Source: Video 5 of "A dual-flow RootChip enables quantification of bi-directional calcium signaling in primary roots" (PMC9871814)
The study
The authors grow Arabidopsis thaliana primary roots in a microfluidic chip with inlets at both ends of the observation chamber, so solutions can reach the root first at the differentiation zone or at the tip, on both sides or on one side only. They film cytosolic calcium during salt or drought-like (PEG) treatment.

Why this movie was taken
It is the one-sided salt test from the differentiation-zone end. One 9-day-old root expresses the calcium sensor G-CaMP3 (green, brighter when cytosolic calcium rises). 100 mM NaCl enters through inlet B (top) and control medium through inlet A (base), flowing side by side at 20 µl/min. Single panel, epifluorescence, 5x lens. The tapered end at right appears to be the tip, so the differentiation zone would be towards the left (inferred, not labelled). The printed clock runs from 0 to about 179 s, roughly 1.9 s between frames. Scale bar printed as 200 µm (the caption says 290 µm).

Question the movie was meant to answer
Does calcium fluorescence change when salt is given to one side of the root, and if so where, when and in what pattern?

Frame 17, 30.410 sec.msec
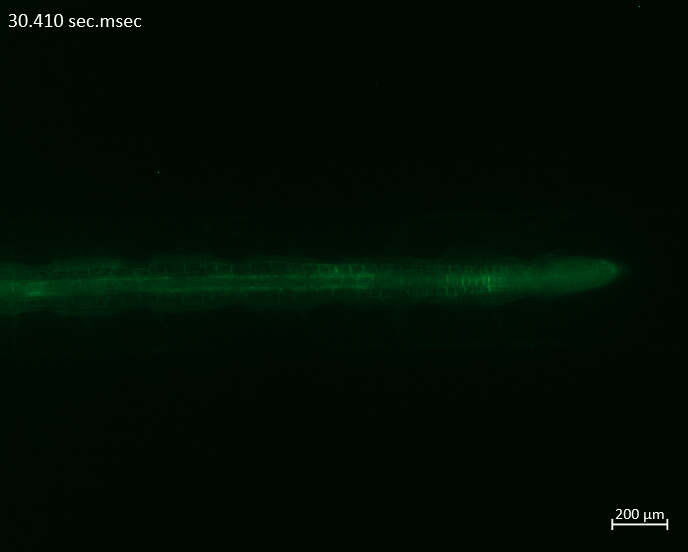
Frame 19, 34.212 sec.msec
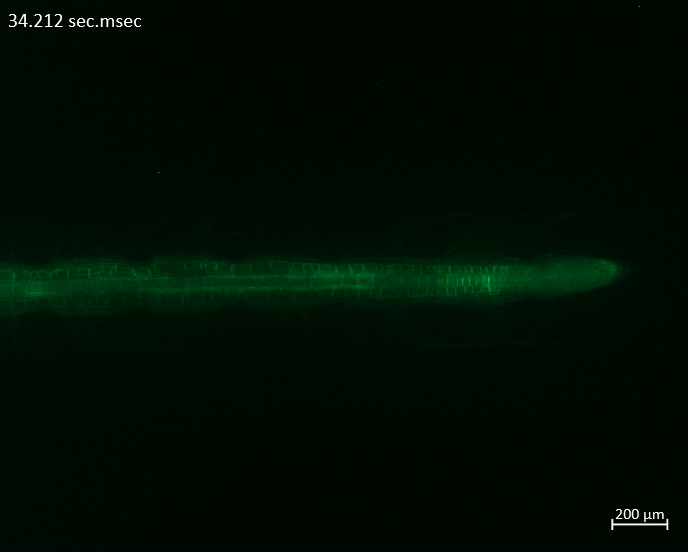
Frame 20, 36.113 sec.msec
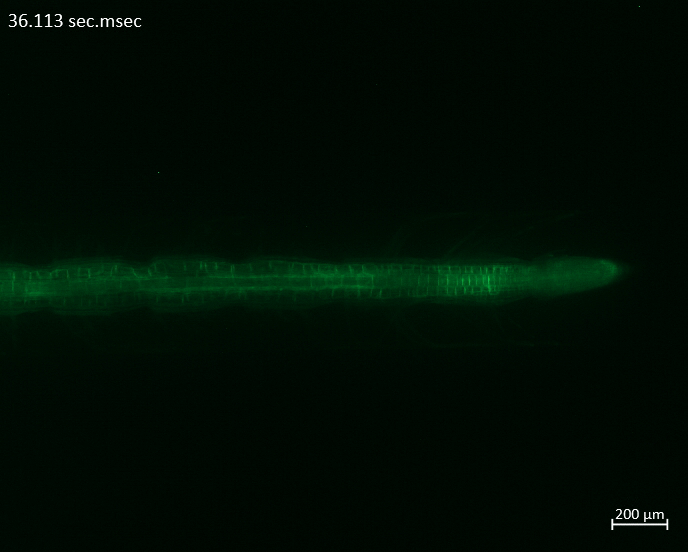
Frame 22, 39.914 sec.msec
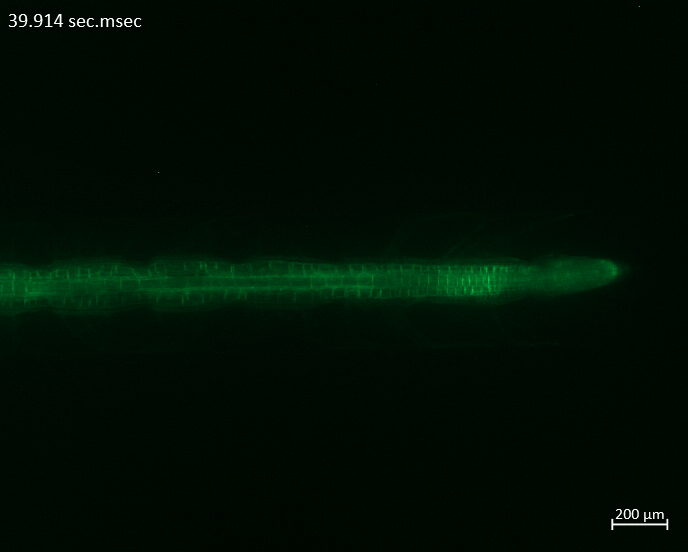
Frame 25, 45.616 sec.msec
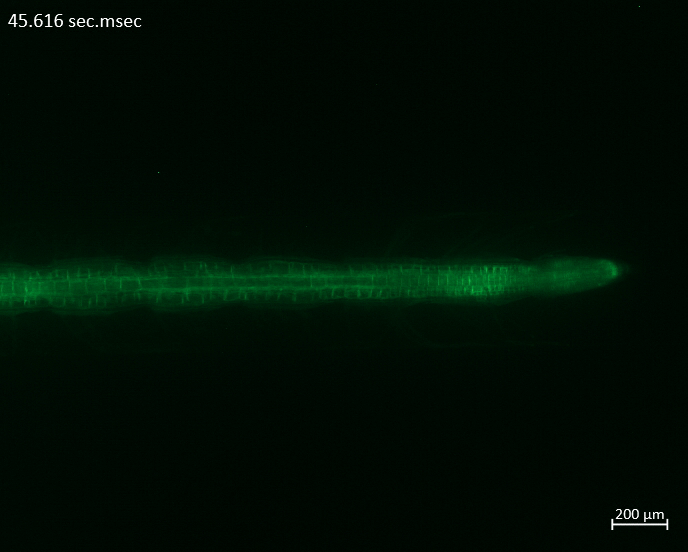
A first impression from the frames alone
Control-flank calcium rise travels shootward, against the expected flow, while the salt flank fires almost at once. Seen: the control flank passes 1.5 times rest at about 33 s in the short cells, 36 s in the elongated region and 39-40 s in the oldest tissue, while the salt flank does so along its length within about 1.5 s. Its peak follows the same order. Inference: the signal may cross the root most easily at the short cells and then be relayed shootward on the untreated side. Rival: salt mixes across the streams most completely downstream. From established physics, NaCl diffuses about 100 µm in a few seconds and 200 µm in roughly ten, so the lags alone do not exclude mixing. The speed is about 200 µm/s by the printed bar and about 290 µm/s if the caption's bar is right.

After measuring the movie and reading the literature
Salt calcium signal crosses one root unevenly
In this one root, salt on one side raised calcium on the untreated side almost at once near the tip but about nine seconds later in the oldest tissue, so the untreated side seemed to light up from tip towards shoot although the signal need not have travelled that way.

The tests that would settle the cause, dye in the salt stream, reversed flow and a second root, are not in the supplied data. Everything below rests on one root, and none of the five other movies opened repeats it.

The first reader saw a real pattern. With salt on the upper side, calcium fluorescence on the untreated side reaches half its rise at about 35 s in the short cells behind the meristem and at 41-44 s in the oldest tissue, and peaks at 55-63 s there instead of 42-44 s. The trend is strong (rho -0.84); the salt flank has none at half-rise (rho -0.13), though a weak one early in the rise. End-wall contrast, insensitive to diffuse haze, gives similar timings. The salt flank's own times span about 4 s, not 1.5 s.

A shootward relay along the untreated side is not the best reading. The midline follows the salt flank in 24 of 26 positions, and the untreated flank follows the midline in 23 of 26. In the oldest tissue times keep rising outward through the untreated cortex, and the gradient across the root is about twenty times that along it, a crossing of 11 µm/s. Such a front sweeps along the root at an apparent 160-360 µm/s without anything travelling that fast. The midline has the same tip-first order, and in the older half the delay that grows shootward is salt side to midline, not midline to untreated side.

My reading, inferred, is local crossing through tissue with a delay that differs along the root: 8-9.5 s in seven of seven oldest positions, under 3 s in five of five short-cell positions. It is no simple age gradient: two older positions cross in about 2 s, and one near the meristem takes 5.5 s. The outermost untreated layer does not always follow, widefield projection may make the midline look intermediate, and salt given from the tip lit both flanks of old tissue together. Whether salt or a cellular relay crosses is untested.

The main rival is salt leaking round in the bath. The inside-out order, the paper's dye image and an estimated mixing width of 31-51 µm argue against it in old tissue, but do not exclude it in the short cells.

The paper already reports the crossing, at 9.4 µm/s; its kymograph sums both flanks. What is new is modest: an uneven crossing delay in one root.

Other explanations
1. Salt reaching the control side through the bath, most completely downstream (about 30%). For: tip-end flanks fire nearly together; slower, broader control rise in old tissue as a weaker dose would give; outermost control layer earlier than the layer inside it in two of three older blocks. Against: inside-out order through +4 to +16 px; delay trend lies in the salt-to-midline leg; the paper's dye image shows sides staying separate; at its stated 6.84 mm/s I estimate a mixing width of 31-51 µm. No dye was used in this run, and mixing in the short-cell zone is not excluded.
2. Signal relayed shootward along the control flank (about 10%). For: tip-first order, later peaks shootward. Against: the midline has the same order; lag is stepwise and reverses in x 300-420; speed depends on threshold; waveform doubles in width.
3. Haze, drift, bleaching or display scaling (under 5%). Against: end-wall contrast gives similar control timings, 41.7-43.1, 38.7-38.8, 36.1-37.6, 34.4-36.0 s from old to young; stable medium-only root.
4. Local width, pillar contact or which cells are in focus. Lag does not follow width (rho 0.25, p 0.22, 26 bins). Pillar and focus effects are untested and could explain the steps.

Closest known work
PMC9871814 (source, opened) is the nearest: same treatment, transverse calcium signal at 9.4 µm/s, close to my 11 µm/s in the oldest tissue. What is left as new: in 1 root, the crossing delay varies along the axis, which gives the control flank a tip-first order.
Stanley et al. 2018 (only as quoted in the source, not opened): one-sided NaCl, transverse 14.1 µm/s.
Choi et al. 2014 (only as quoted, not opened): local salt, wave both ways at 400 µm/s through cortex and endodermis.
PMC5585204 (opened, NaCl passages): salt shock in bath; no one-sided exposure in those passages.
PMC10286661 (opened, passages): extracellular ATP at the tip, diminishing wave to mature tissue, GCaMP3; different stimulus.
PMC7503278 (title and opening of abstract, a check, not opened): cell-type GCaMP3 in roots.

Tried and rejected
Root width as cause of lag: no correlation. Haze as sole cause: wall-contrast timing agrees. A smooth conducted wave: disfavoured, lag is stepwise and locally reversed. Replication: 0 of 5. Videos 2, 4, 8 and 10 not opened (limit of five). Literature: seven of ten searches gave no paper reporting crossing time along the root axis; Stanley 2018 and Choi 2014 were not read, so absence in print is not established.

